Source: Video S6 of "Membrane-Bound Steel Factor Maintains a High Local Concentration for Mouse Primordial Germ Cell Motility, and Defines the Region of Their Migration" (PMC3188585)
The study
Primordial germ cells (PGCs), the embryonic precursors of eggs and sperm, travel through the mouse embryo to the genital ridges, the future gonads. Steel factor is a signal made by the cells around them, in membrane-bound and soluble forms; PGCs carry its receptor, c-kit. The authors film PGCs in cultured embryos and slices and test what each form does.

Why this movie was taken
It is the untreated control for slices given 200 ng/ml soluble recombinant Steel factor. It shows one cultured slice of a wild-type (Steel+/+) E11.0 embryo, an age by which PGCs have reached the genital ridges, with no Steel factor added. PGCs are green (Stella-GFP); the tissue appears in grey behind them. Single panel, confocal microscope, 37°C. No structures are labelled in the frames. The printed clock runs from 0.00 to 11.55 h over 100 frames, about 7 min apart. Scale bar 100 µm.

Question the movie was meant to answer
Without added Steel factor, how do the PGCs in the slice behave over about 12 h, in movement, position and arrangement?

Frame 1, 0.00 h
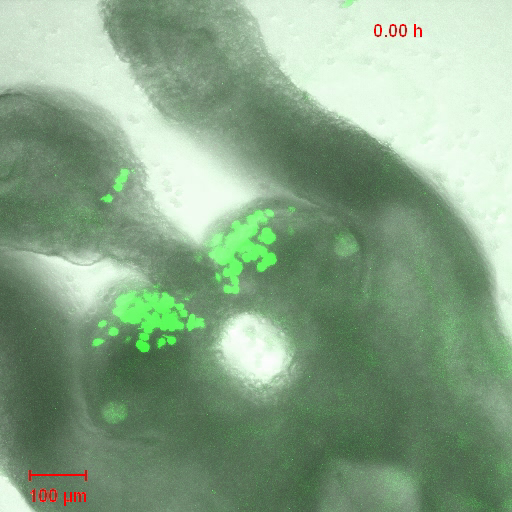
This slice cuts across the embryo's trunk as its primordial germ cells (PGCs) settle into the future gonads. The gut hangs from the back of the body on its mesentery, with a genital ridge bulging into the body cavity on each side of the mesentery root. The open hole in the midline between the ridges is probably the dorsal aorta, and the faint round profile farther out on each side probably the mesonephric duct.

From other work, PGCs leave the hindgut at about E9.5 and crawl through the mesentery to the ridges. Along the way, neighbouring cells supply Steel factor, which activates c-kit and supports PGC survival and motility. Here the PGCs have only the slice's own Steel factor, so their behaviour sets the baseline for judging added soluble factor.

Migration looks largely complete: Stella-GFP marks a dense colony in each ridge, with many PGCs touching so closely that their outlines merge, and a few lying singly or in small groups at the margins. A short row of about four PGCs remains in the gut or adjoining mesentery, probably stragglers. The midline between the colonies is nearly empty. One frame cannot show whether the clustered cells have stopped moving or are still jostling within the ridge.

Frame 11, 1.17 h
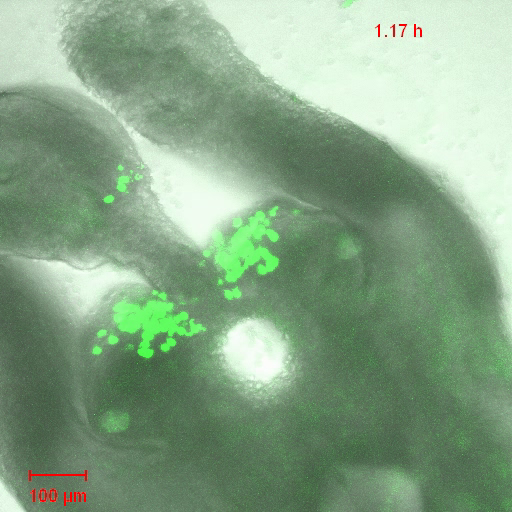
The PGCs in the ridges are still active, shuffling within their colonies rather than travelling. At the aortic side of one ridge, a pair has separated from the main cluster, while cells along that ridge's outer edge have changed neighbours. In the other ridge, the three outlying PGCs have mostly moved along with the tissue. The body wall has also swung toward the gut, so small shared displacements reflect the slice deforming, not cell crawling.

The stragglers fare differently. From about 0.6 h, the end of their row nearest the tissue edge breaks into small Stella-GFP-positive pieces, which have scattered by 1.17 h, while the cell at the opposite end stays intact, rounded and almost stationary. This looks like apoptosis of at least one PGC, although severe blebbing without death remains possible. In other work, PGCs left in the midline die through a Bax-dependent pathway as local Steel factor falls; the same loss of survival signal is probably at work here.

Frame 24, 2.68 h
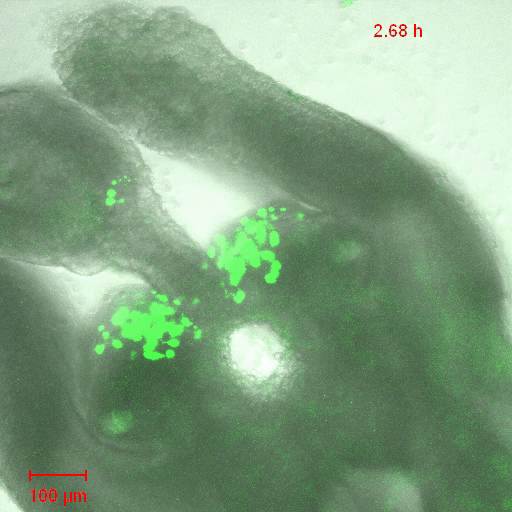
PGCs are now being lost beside the midline as well as in the gut. The tip of one colony nearest the aorta, probably more than one PGC, breaks up from about 1.5 h, and by 2.2 h it is a scatter of small Stella-GFP-positive pieces around one larger body. In the other ridge, one member of the detached pair sheds fragments from about 2.4 h while its partner stays large. Both look like apoptosis, although severe blebbing could look similar.

In the gut, the end of the row nearest the tissue edge continues to crumble into a trail of small pieces, leaving two intact stragglers. These remain motile. The middle cell elongates by 2.2 h, moves about 20 µm away from the tissue edge and touches the inner cell by about 2.5 h. The inner cell's body stays put, but from about 1.6 h it extends a thin process toward the tissue edge, swollen at its end and nearly 20 µm long by 2.68 h, so it is exploring rather than inert. Neither heads clearly toward a ridge; they may lack a directional cue.

Elsewhere in the ridges, PGCs keep rearranging locally. A curved chain extends toward the aorta from one colony, and neither colony disperses.

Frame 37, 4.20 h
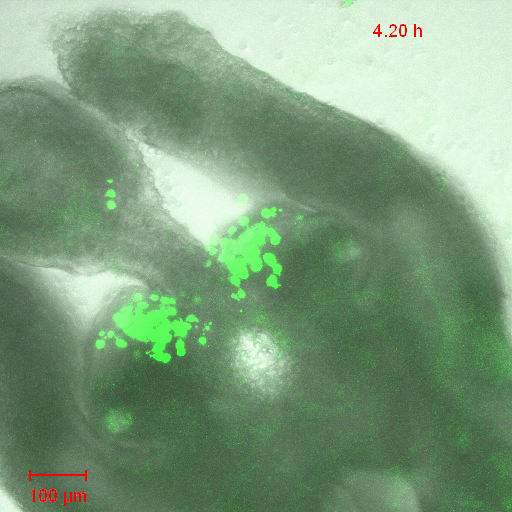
The PGC nearest the aorta survives its neighbour's break-up. The pair that had merged into one lobed mass separates again by about 3.2 h into a rounded cell and a smaller body. The rounded cell stays whole, with a slender process reaching the colony from about 4.0 h. Loss there is therefore probably limited to its partner. At the facing margin of the other colony, fragments of the PGCs that broke up earlier remain, while one rounded cell stays intact nearby. Low local Steel factor could explain the losses on the midline side, but damage from slicing and culture could contribute.

The main colonies hold together while their cells trade contacts. The curved chain separates into cells and reconnects differently, its tip cell tapering to a point by 4.20 h, a sign of continued motility. From about 3.4 h a faint PGC is visible just beyond one ridge's coelomic surface, either extruded or newly in view.

In the gut, two stragglers persist with a small piece beside them, and most other debris has vanished, consistent with clearance. The inner cell withdraws its process by about 3.1 h, puts out another on its opposite side by 3.4 h, and loses contact with its neighbour as it moves. These are reversible protrusions of a live, motile cell. The aortic opening is also filling in, probably as surrounding tissue or loose cells close over it.

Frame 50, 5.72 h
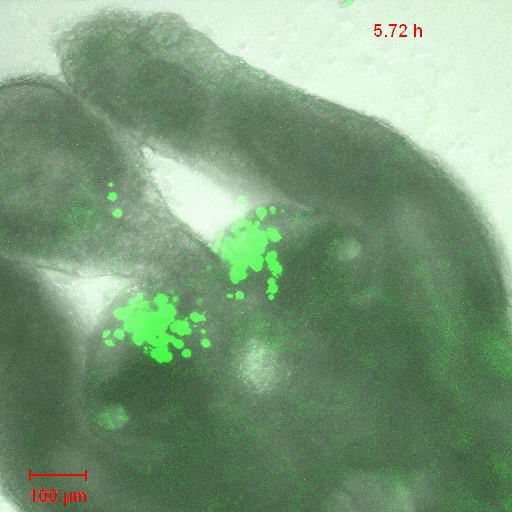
A straggling PGC in the gut keeps moving: the inner cell, already parted from its neighbour, shifts about 13 µm farther along, mostly by 4.9 h, widening the gap between their centres from about 19 to nearly 30 µm. It heads broadly toward the mesentery root, but so short a step does not show guidance. Adhesion between these two cells is evidently too weak or brief to hold them together.

In the ridges, PGCs keep exchanging contacts without leaving as a group. The curved chain's tip cell and the cell behind it put out pointed protrusions around 4.6–4.9 h. The tip cell then lengthens into linked lobes and detaches, its main body ending only about 10 µm nearer the aorta. This looks like attempted crawling, although the small piece at its end could be a bleb or early fragmentation. In the other colony, cells facing the midline loosen from the main mass, while the outer stragglers draw slightly closer to it. Local motility therefore persists on the slice's own Steel factor, probably constrained by adhesion and crowding.

Debris at that midline-facing margin thins, consistent with clearance. No bright PGC clearly dies, but one faint, probably deep-lying cell beside that colony's deep edge turns to specks by 5.7 h. The aortic opening keeps filling in.

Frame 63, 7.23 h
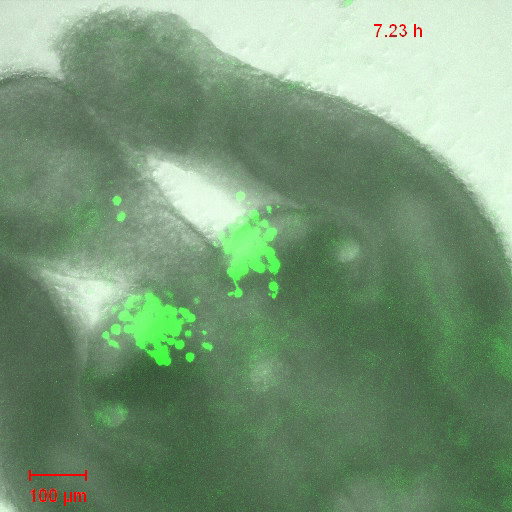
The PGCs at the colony edges are mostly drawing back in, so the loosening at 5.72 h was temporary rather than the start of dispersal. In one ridge, a midline-facing PGC moves steadily about 12 µm toward the main mass and touches it by 7.23 h. In the other, the inner part of the curved chain rejoins its colony, while the tip cell stays outside, nearly stationary, with small pieces beside it. The surviving PGC of the pair near the aorta, still accompanied by a small body left from its neighbour, becomes linked to the colony by a thin process, faint at 6.9 h and clear by 7.1 h. This could be a protrusion or a retraction fibre; either implies adhesion and a working cytoskeleton. PGCs express E-cadherin in other work, which probably contributes to this clustering.

The two gut stragglers shift together by about 12 µm, partly with the tissue, and their neighbouring piece fades to faint specks, consistent with clearance. The PGC beyond the coelomic surface becomes brighter and sharper, so it may be emerging or simply entering focus. The aortic opening narrows and dims further.

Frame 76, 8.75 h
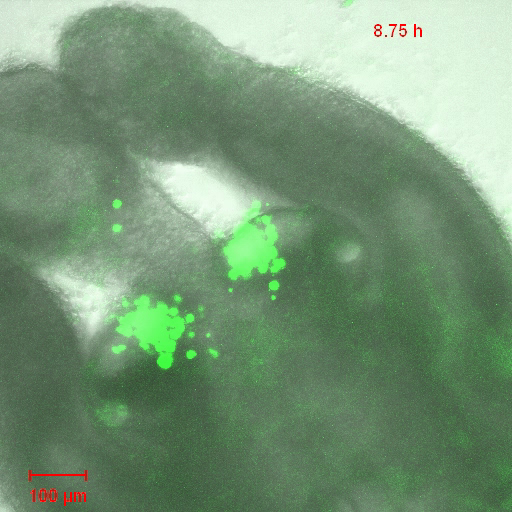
The PGC colonies are compacting as edge cells move inward: the outline of each shortens by about a sixth in this interval, while the labelled area falls by less than a tenth. The surviving PGC of the pair near the aorta draws its body along its thin process into the main mass between about 7.5 and 7.9 h. That argues for an actively contracting cell rather than a passive fibre. The small body that stays behind is its old neighbour, present since about 3 h, and it dwindles once left alone. On the outer side of the other colony, one straggler touches the main mass while the other two join each other. Adhesion probably retains cells once they make contact.

Inward movement is not universal. The curved chain's former tip cell extends a spike from about 7.5 to 7.9 h but stays put, and a midline-facing PGC shrinks into dimmer pieces by about 8.5 h, possibly another death. The PGC beyond the coelomic surface overlaps this ridge's outermost PGCs from about 8.0 h, but overlap in projection cannot show whether they adhere. In the gut, the inner straggler elongates and moves roughly 15 µm farther from its neighbour, so isolated PGCs remain motile without reaching a ridge. The aortic opening is now barely discernible.

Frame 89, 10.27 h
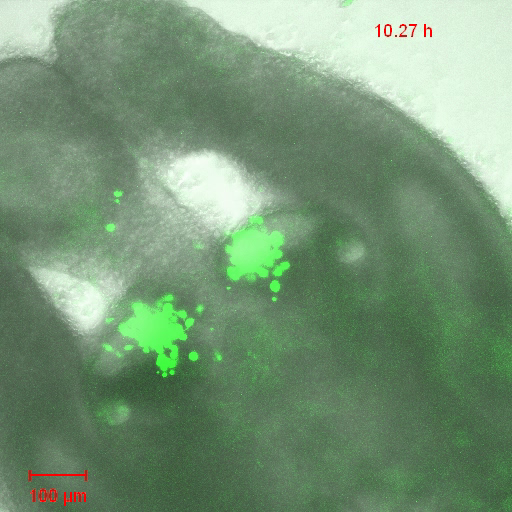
PGCs are now being lost from several edges while the main colonies stay compact. At one ridge's coelomic surface, a rounded PGC, probably the one first seen outside the surface, lies free in the body cavity at about 9.0 h, touches the surface PGCs again from 9.2 to 9.7 h and is free once more at 9.8 h. By 9.9 h only a small remnant is left close to the same spot, and it soon fades. The on-and-off contact fits a loosely attached or floating cell. Its sudden shrinkage fits lysis or a move out of focus, and extrusion from the ridge remains only a possible origin.

In the other ridge, a large PGC or tight group at the deep edge buds off small lobes from about 9.0 h, probably apoptosis. The two joined outer stragglers separate into smaller, dimmer pieces, so contact alone does not secure retention or survival. Some midline-facing cells still draw into this colony.

In the gut, the outer straggler elongates and turns ragged near 9.6 h, then breaks into two pieces of similar size by 10.0 h, the inner of which dwindles to a small satellite. This looks like fragmentation; the ragged outline and unequal fate argue against division. The inner straggler shifts about 10 µm, partly with the deforming tissue. Neither reaches a ridge.

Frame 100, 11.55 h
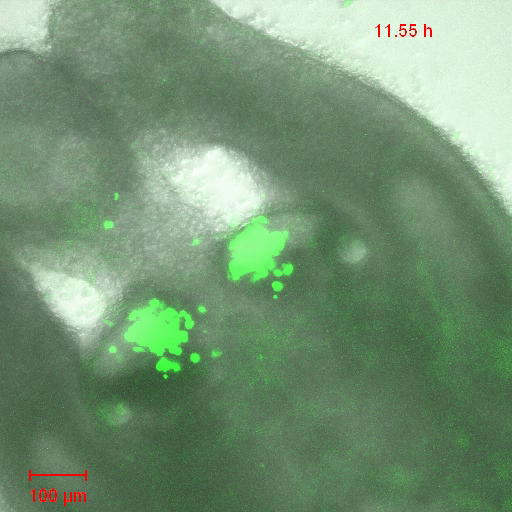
The PGC colonies finish more compact, as cells at their margins pack against the main masses. In the ridge whose PGC was lost into the body cavity, gaps between edge cells close and the scalloped outline smooths, mostly by 11.1 h. In the other, two midline-facing PGCs become joined to the mass. Since the start, the outline has shortened by nearly 30% in the first colony but only about 10% in the second, at similar labelled area. PGC-PGC adhesion with continued local motility probably drives this, although saturated Stella-GFP may hide narrow gaps.

Compaction is incomplete: the fragmenting group at the deep edge separates from its colony by about 11 h, and several single PGCs or remnants near the aorta barely move. Of the outer pieces on that colony's far side, two faint ones fade, consistent with clearance, while brighter ones persist.

In the gut, the outer straggler shrinks to a small sliver and its satellite vanishes, favouring death over transient blebbing. The inner one persists, nearly stationary.

Over the whole movie, the slice's own Steel factor accompanies local PGC movement and clustering without colony dispersal, but isolated cells are often lost. This control alone cannot show that Steel factor causes either outcome.

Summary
By E11.0 most PGCs have reached the genital ridges, where they receive only the slice's own Steel factor. At 0 h they form two loose colonies flanking the mesentery root, with about four stragglers in the gut or mesentery. Through 5.72 h the ridge PGCs trade neighbours, and a curved chain breaks and reconnects without either colony dispersing. From about 7 h edge cells draw inward; one PGC, the survivor of a pair near the aorta, retracts along a thin process into its colony at 7.5–7.9 h. By 11.55 h one colony is clearly more compact and smoother (its outline nearly 30% shorter), the other modestly so (about 10%), probably through PGC-PGC adhesion plus local motility, although tissue contraction may contribute.

Isolated PGCs fare worse. Gut stragglers fragment from 0.6 h, and the outer survivor breaks up after 9.6 h. PGCs facing the midline break up at about 1.5–2.7 h and 8.5 h, and a deep-edge group does so from about 9.0 h. This resembles apoptosis followed by clearance, but no death marker confirms it. The aortic opening meanwhile closes. It also closes in the companion slice given soluble Steel factor, so closure probably reflects slice culture.

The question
Without added Steel factor, PGCs remain locally motile but stay clustered in the ridges. Individual cells move roughly 10–20 µm in short episodes, partly confounded by tissue deformation. The colonies keep their places in the ridges, shifting only some 25–35 µm as the slice deforms, and become tighter (compare 0.00, 5.72, 8.75 and 11.55 h), while separated cells often fragment or disappear (2.68, 8.75 and 11.55 h). No gut straggler reaches a ridge.

The movie answers the question partly. Arrangement and position are clear, but speed needs tracking corrected for tissue movement, and saturated Stella-GFP hides cells inside the colonies. One slice cannot show how typical this is. In the companion slice with 200 ng/ml soluble Steel factor, PGCs instead spread out of the ridges toward the midline, but one slice of each cannot establish the effect.

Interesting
First, PGCs outside the colonies seem to be lost more often than those inside. Contact, or Steel factor concentrated in the ridge, may support survival. My confidence is moderate, because deaths inside a saturated mass would be hard to see, and some isolated cells survive throughout or rejoin. Unsaturated three-dimensional imaging with a caspase reporter, with and without E-cadherin or c-kit blockade, would test this.

Second, one PGC whose neighbour had fragmented joins its colony along a thin process (about 6.9–7.9 h), leaving the neighbour's remnant behind. Actomyosin contraction along an adhesive process could gather edge cells. I am fairly sure of the retraction but unsure of its mechanism or frequency. A membrane and F-actin reporter, plus myosin inhibition, could test it.

Third, a PGC appears beyond one ridge's coelomic surface from about 3.4 h, later touches and leaves the surface cells, and shrinks to a remnant between 9.8 and 9.9 h. The coelomic epithelium may have extruded it, or the cut surface may be leaking cells. Confidence in the loss from view is high, in extrusion low. An epithelial label and imaging of intact ridges would distinguish these.

